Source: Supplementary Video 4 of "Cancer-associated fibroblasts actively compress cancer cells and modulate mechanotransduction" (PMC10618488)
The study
The authors ask how cancer-associated fibroblasts (CAFs), contractile stromal cells found around tumours, interact mechanically with cancer cells. They use mouse tumours, tumour slices and cocultures. Patient-derived xenografts (PDX) are human rectal tumours grown in Nude mice, so the cancer cells are human and the CAFs are mouse.

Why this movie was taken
Most cocultures in the study are built by patterning circular cancer cell clusters and adding CAFs around them. Here nothing is patterned: cancer cells and CAFs left a PDX tumour fragment on their own. No drug or genetic treatment is mentioned. Single-panel phase contrast timelapse, greyscale, no fluorescent markers. A title card comes first. The paper identifies one cancer cell cluster at the right and another at the bottom left; a yellow dashed outline and label mark the latter. The clock is hh:mm and reads 54:00 in the last frame; the frame interval and substrate are not stated for this movie. Scale bar 100 µm.

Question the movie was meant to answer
When not patterned, how do CAFs and cancer cells arrange relative to each other, and do the cancer cell clusters change over time?

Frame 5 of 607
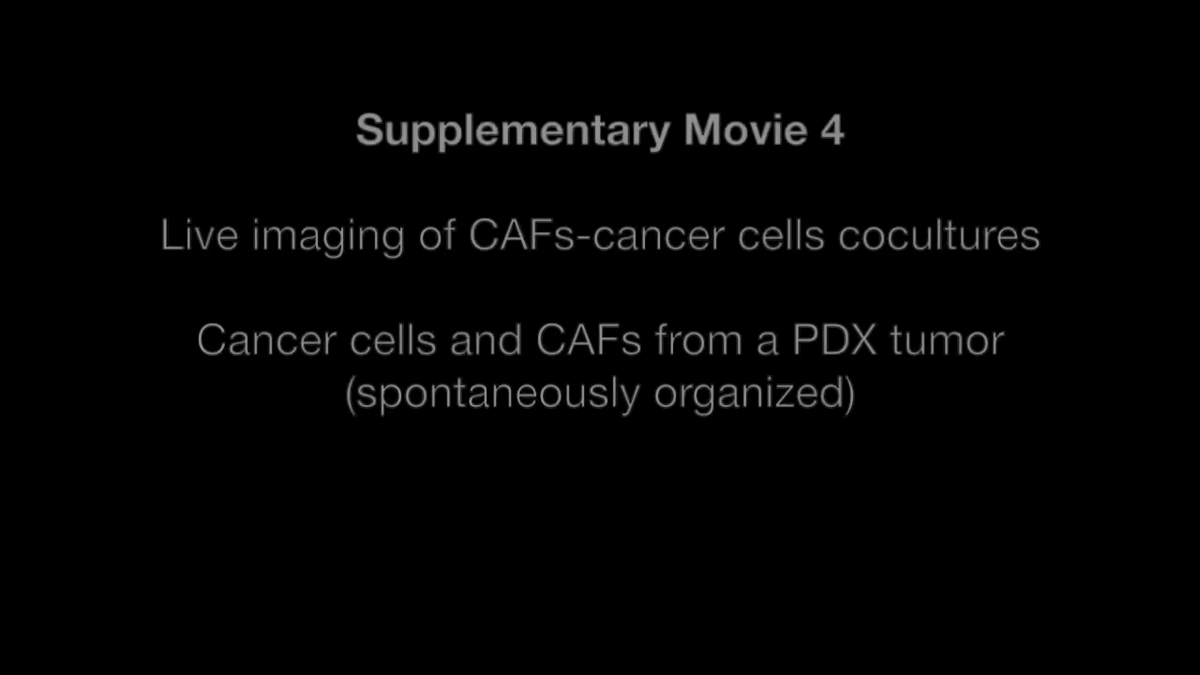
The system is a small piece of tumour ecology rebuilding itself in a dish: human rectal cancer cells and mouse CAFs that have both migrated out of a PDX fragment. Carcinoma cells of this origin typically hold together through E-cadherin junctions linked to actin, so they tend to spread as cohesive epithelial islands. CAFs are elongated, motile and contractile; in other work, their actomyosin stress fibres pull on matrix through integrin adhesions, and they deposit and align fibronectin and collagen. Where the two populations meet, an island's shape should depend on a balance: cancer cells spreading, dividing and crowding outward, against any adhesion, confinement or inward tension supplied by the fibroblasts around them.

Because nobody patterned these cells, the experiment tests whether CAFs take up positions around cancer clusters by themselves, and whether the clusters then spread, hold their shape, or become compacted. Without markers, cell identity will rest on morphology and the authors' annotation, and force can only be inferred from deformation and movement.

The frame is still the title card, which describes the coculture as "spontaneously organized" but shows no cells, so the starting arrangement of CAFs and cancer cells cannot yet be judged.

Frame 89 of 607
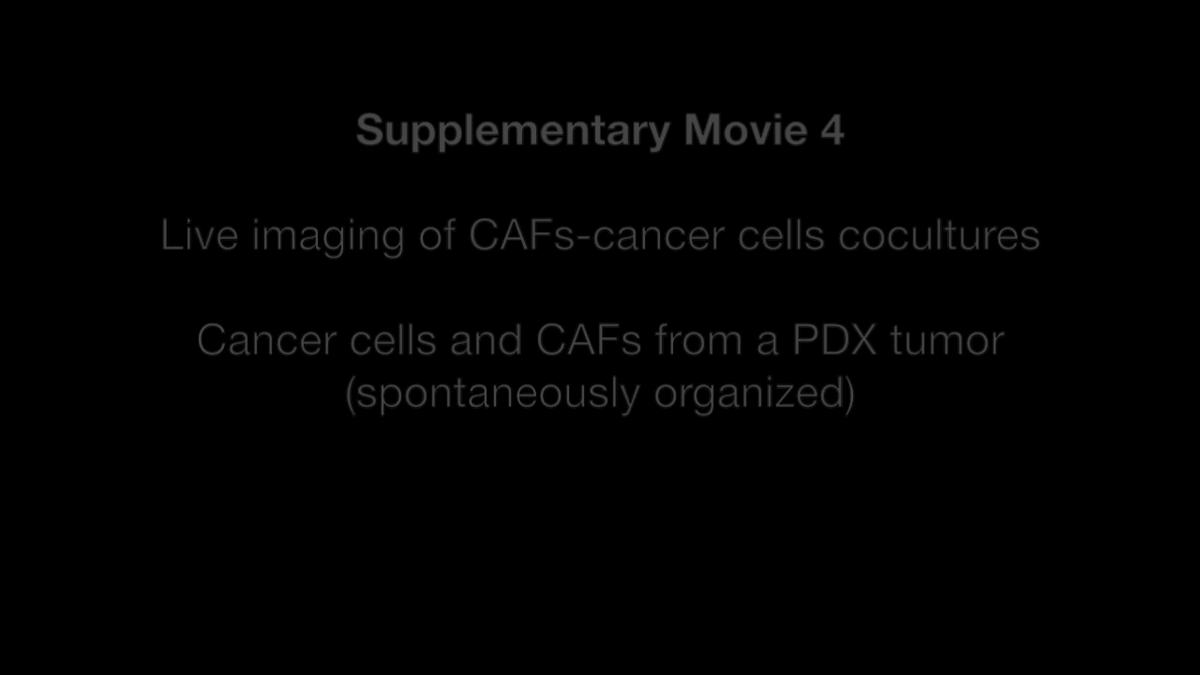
The coculture has not come into view yet: the title card is only fading out, so no cell has been seen and nothing can be said about how the CAFs and cancer cells behave over this stretch. No culture time can be assigned to it either, because no clock is showing.

One point matters for reading the first cell images. These cells left the fragment before filming began, so any CAF arrangement around a cancer cluster at the opening will already be a product of earlier migration, adhesion and perhaps matrix deposition. A ring of CAFs present from the start would show that the two populations can settle that way unpatterned, but not how they got there. Evidence for active compaction would have to come from later change: a cluster boundary drawing inward, or cancer cells piling up, while the neighbouring CAFs stay attached and move with it.

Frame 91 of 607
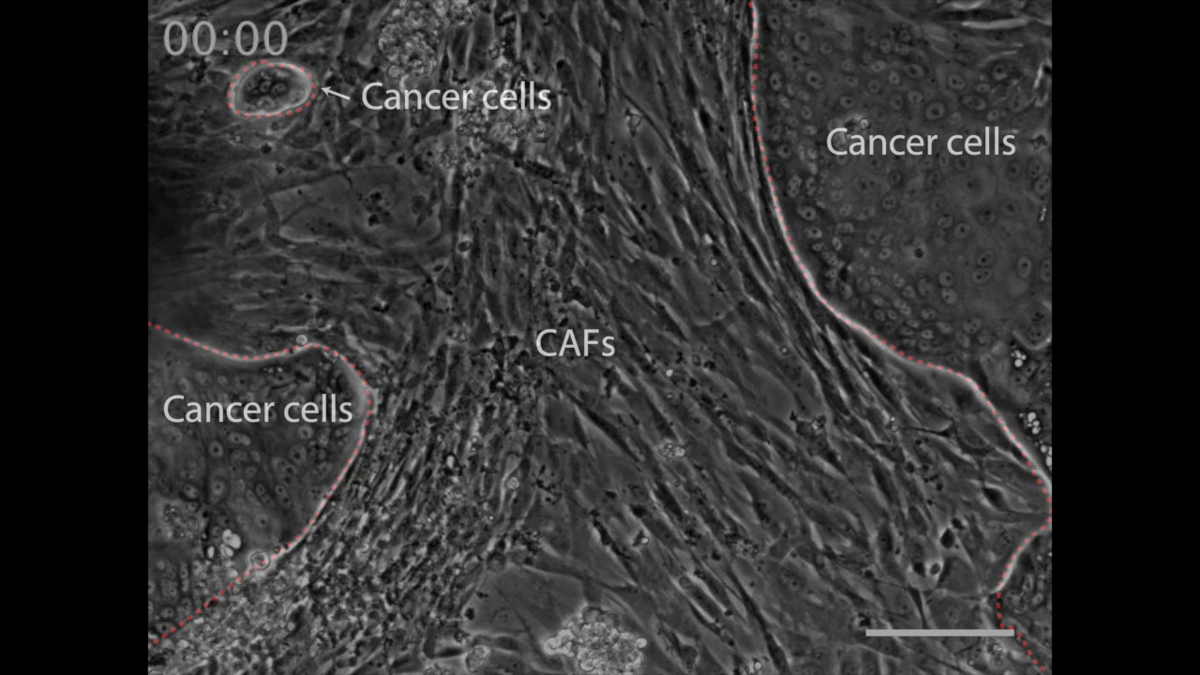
The two populations have already sorted into separate territories by 00:00, the first view of cells. The cancer cells form cohesive, flat epithelial sheets with rounded nuclei and prominent nucleoli, while spindle-shaped CAFs fill the space between them. Few if any cells visibly intermix across the outlined borders.

The CAFs next to the large right-hand cluster lie side by side along its margin in tight, curved bundles, and those flanking the lower-left cluster also run largely along its edge. Such alignment would suit a contractile cable or belt, but contact guidance and crowding could produce it too. The smooth borders probably reflect cohesion within the epithelium and perhaps tension along the interface.

A third, small cancer island, surrounded by stroma, has a bright rim that suggests a raised edge, although phase halo exaggerates this. It may already be compacted, or simply be small and rounded. One time point shows organization, not force; whether these borders move inward is the test.

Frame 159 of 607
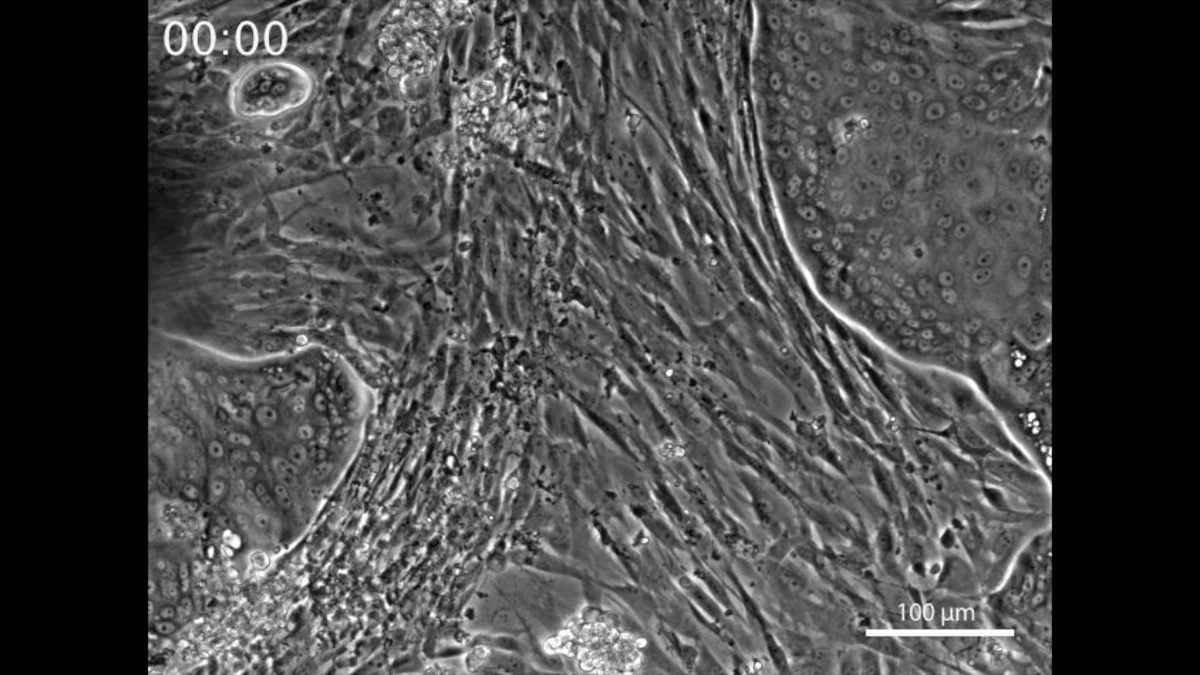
The coculture has not advanced: the clock still reads 00:00, and cells and borders sit where they were, so this is the same time point without the outlines. It serves as the baseline for judging later change.

The bare borders support the earlier reading of separate territories, with one refinement. The right-hand cluster has a continuous bright margin, consistent with a thickened or steep epithelial edge, and its nuclei look smaller and more closely packed near the CAF bundles than in the flatter interior. That gradient could reflect lateral compression by the CAFs, but local proliferation or crowding at a stalled edge would look similar.

The CAF arrangement is not a uniform ring. Fibroblasts run parallel to the upper part of this border but meet its lower part more obliquely, so any pull on the cluster is probably uneven. The lower-left cluster's lower edge fades into granular, rounded material, making that stretch of border less certain.

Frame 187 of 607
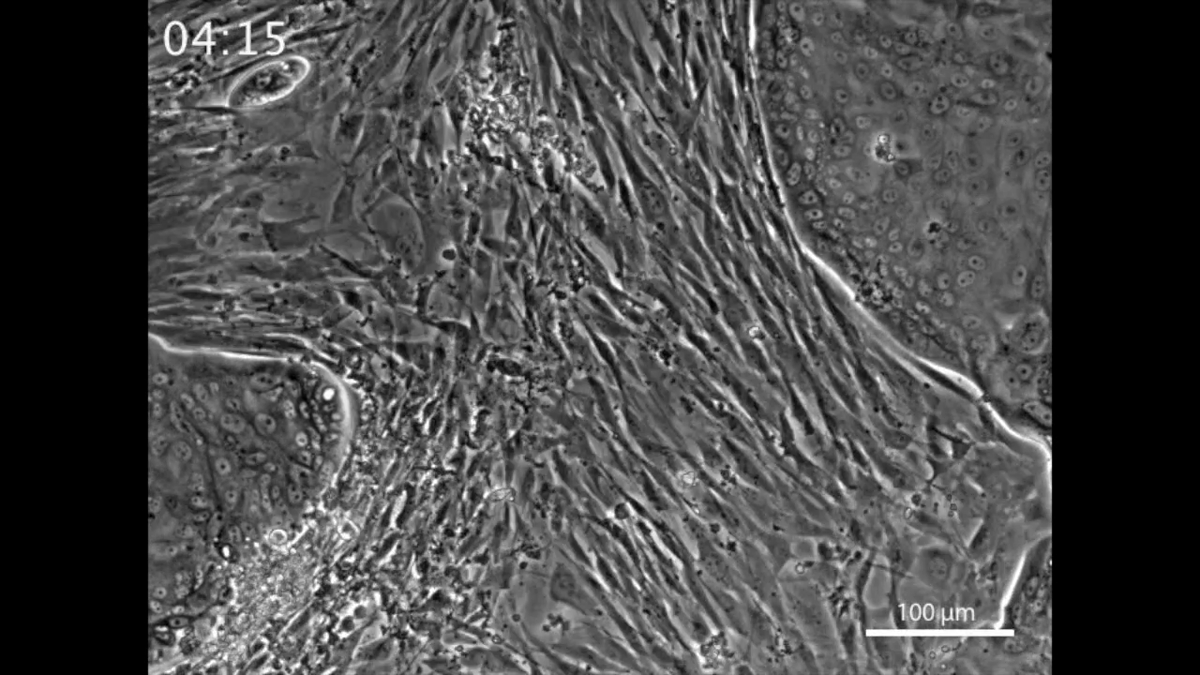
The CAF–cancer interface has begun to yield toward the epithelium: both large clusters lose ground over these four hours. The rounded shoulder of the lower-left cluster draws back gradually by roughly 10–15 µm while its upper edge straightens. The bulging, oblique part of the right-hand margin retreats by a similar amount, whereas its upper part barely moves. The small island stays in place but narrows into a tilted oval.

Edge straightening is what tension along an interface would produce. CAFs above the lower-left cluster now form clearer parallel bundles along its edge, as a contractile belt would, and the slow pace fits actomyosin remodelling in a crowded layer better than sudden detachment. The right-hand margin's oblique segment also brightens and thickens, suggesting that its edge is rounding up, although halo makes height uncertain.

Epithelial self-contraction or passive pushing by CAFs remain possible, and the cluster interiors still look flat, without obvious piling up of cells.

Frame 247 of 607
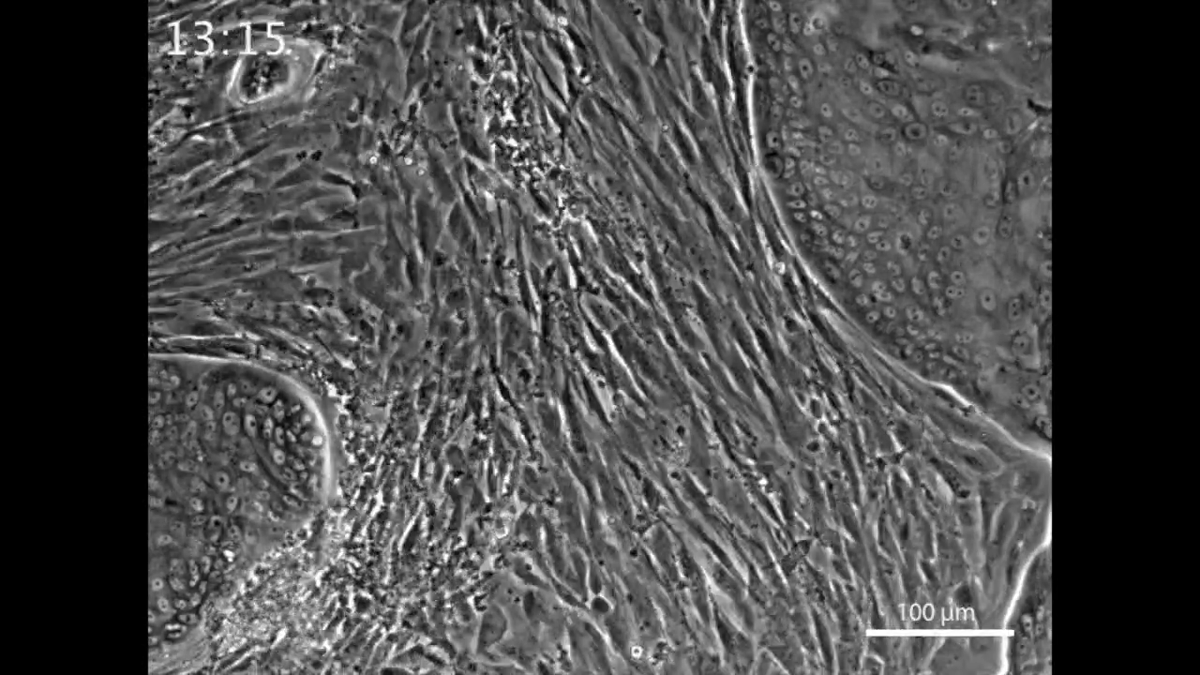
Both CAF–cancer borders are pulled and then partly let go in these nine hours, so compaction is not a steady creep. At the lower-left cluster, a bright rim and the cancer cells just beneath it move inward together by about 35 µm until 09:30, leaving a smooth, flat strip between rim and stroma. By about 10:15 those cells spring back 10–12 µm and the rim returns to the outer edge. Such recoil suggests that part of the displacement was elastic and held by tension, perhaps from a CAF ring that slipped. The net retreat at the shoulder is still about 20–25 µm, the upper edge moves much less, and the cells beneath the shoulder end more tightly packed and sharply outlined.

At the right-hand cluster, CAF strands that had come to lie over the upper margin give way abruptly. Between 07:00 and 07:15 a smooth bare margin reappears 7–12 µm further toward the stroma, while the nuclei behind it shift only 2–3 µm, so this is mostly uncovering or quick respreading of the edge. The middle and lower border then advances another 10 µm gradually, and its kink smooths into an arc beside newly aligned CAFs, as line tension or epithelial spreading would allow. The central lower stroma stays put, so stage drift does not explain these shifts.

The small island broadens again, so its earlier narrowing was reversible.

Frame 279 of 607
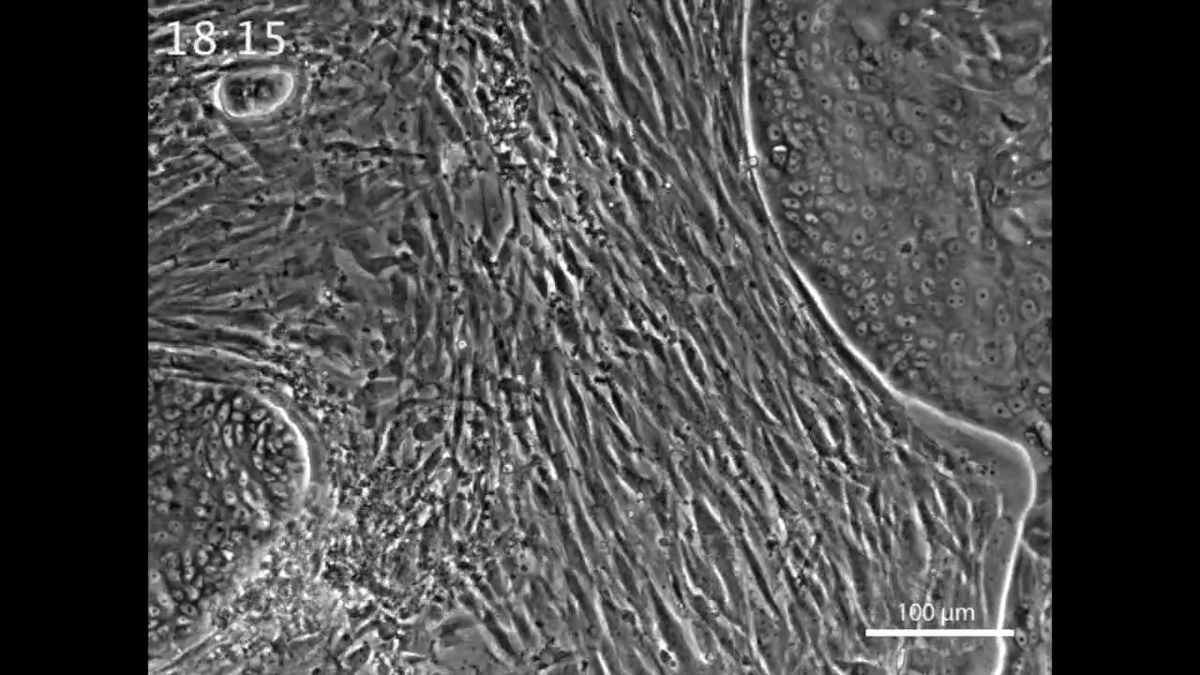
The lower-left cluster now compacts in earnest. After holding, or bulging slightly, until about 14:15, its rounded margin recedes steadily by about 20–25 µm. CAF bundles follow its upper edge inward, and the cancer cells beneath the shoulder become crowded, elongated and sharply outlined. Because packing rises as the edge moves, drift alone cannot explain the retreat; actomyosin tension in the CAFs is a plausible driver, with epithelial self-contraction still possible. The small island also contracts, into a flatter oval with a brighter rim, probably rounding up.

The right-hand cluster does the opposite along its lower border, advancing roughly 15 µm while its upper margin barely moves. The sharp stromal wedge pushing into it blunts and withdraws, leaving a continuous curved edge. The CAFs do not move as one sheet: those between the two smaller clusters creep about 10 µm toward the left-hand territory, those along the right-hand border stream along it, and the middle of the stroma hardly moves. Each border is therefore probably being reshaped by its local CAFs and by its own epithelium, rather than by one stromal layer dragged across the field.

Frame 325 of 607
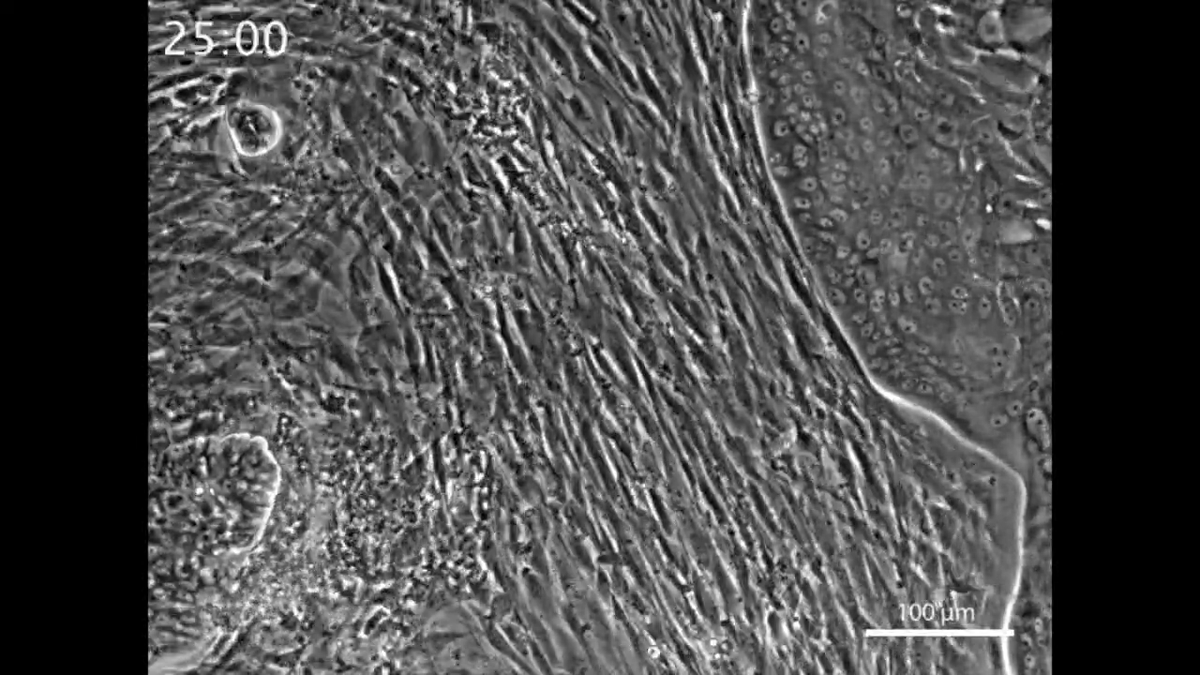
The lower-left cluster's exposed area shrinks fast as the CAFs close in on it. Its upper edge draws in by roughly 40 µm, quickest before about 22:00, and its rounded side by about 20–30 µm. Its smooth margin becomes scalloped and its sharply outlined cells give way to a dense, granular texture, as expected if crowded cells are piling up, though some may be dying. Rows of cancer cells inside move with the edge and draw together, so compression is real; but CAFs now cover the ground the edge has left, and flat cancer cells could remain beneath them.

The CAFs between the two smaller clusters flow 20–50 µm toward the shrinking cluster, while the middle of the stroma hardly moves. That inflow fits CAF traction closing on the cluster, although the CAFs could also be following a contracting epithelium. The bundles along its upper edge lose definition, so a visible belt is not required. The small island rides with this flow, about 25 µm closer to the lower-left cluster, and rounds from an oval into a bright-rimmed disc, probably a spheroid.

Along the right-hand cluster, the upper-middle margin draws in by roughly 10 µm while the lower kink advances beside taut-looking CAF bundles. The wedge below sharpens again, then blunts. From about 22:30 a few bright ridges appear on this sheet's far side and begin to fade by 25:00, a small, local disturbance.

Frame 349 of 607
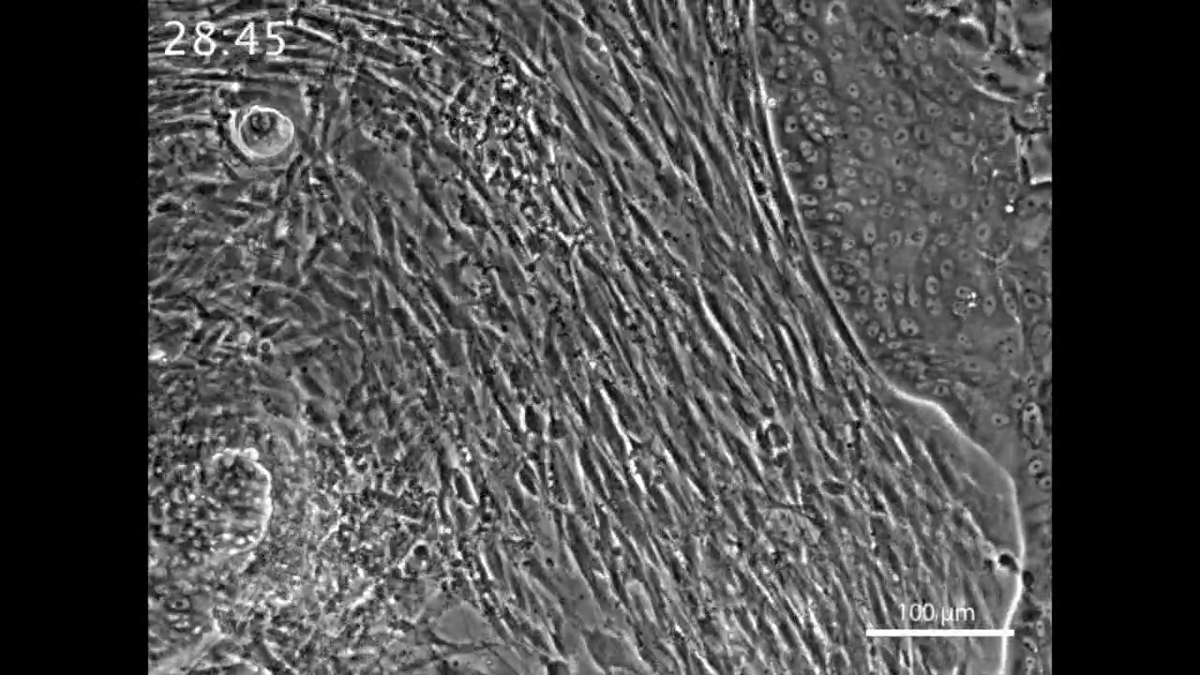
The lower-left cluster is still compacting, at roughly half its earlier rate: its upper edge draws in by about 10–15 µm and its rounded edge by 5–10 µm, while the scalloped rim and granular interior persist. A dense mass probably resists further squeezing more than a flat sheet, although weaker CAF pull would also slow it. The CAFs between the two smaller clusters keep flowing toward it, by up to about 20 µm. The small island stays a bright-rimmed disc and shifts slightly toward the stroma, so its compact form looks stable.

The CAFs reorganize as they flow. Above the small island they assemble into long, curved bundles, and cells between the two islands lose their broad, flat outlines as narrower, aligned cells fill the space. Such arcs could transmit tension around an island, but crowding could align them too.

At the right-hand cluster, the upper margin recedes by roughly 5–10 µm and the kink shifts inward along the edge. Cancer cells just inside it look flattened into closely spaced rows, suggesting local compression, while the wider interior remains a flat sheet.

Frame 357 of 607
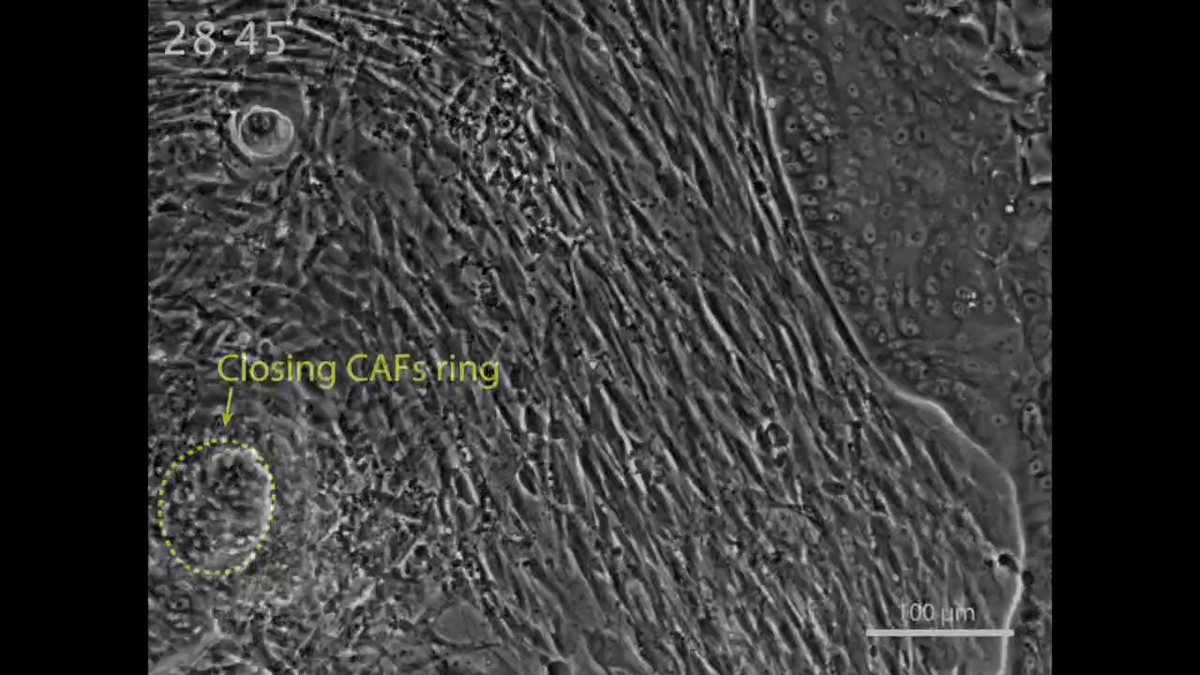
The coculture has not moved on: the clock is held at 28:45 and no cell or border has shifted, so this pause adds the authors' reading rather than new behaviour. They interpret the compacting lower-left cluster as enclosed by a closing CAF ring, now an oval roughly 75 by 90 µm.

In a closing ring, CAFs linked around the cluster would shorten through actomyosin, turning tension along the ring into inward pressure on the cancer cells. That would fit the earlier edge retreat, crowding and granular texture. Faint curved streaks just outside the upper, stroma-facing margin would suit such a ring, but individual CAFs are hard to resolve there. The cluster's edge is sharp only on its upper and stroma-facing sides, so a complete ring rests partly on the annotation. Further shrinkage on all sides would support closure; one-sided retreat would favour uneven pulling or epithelial self-contraction.

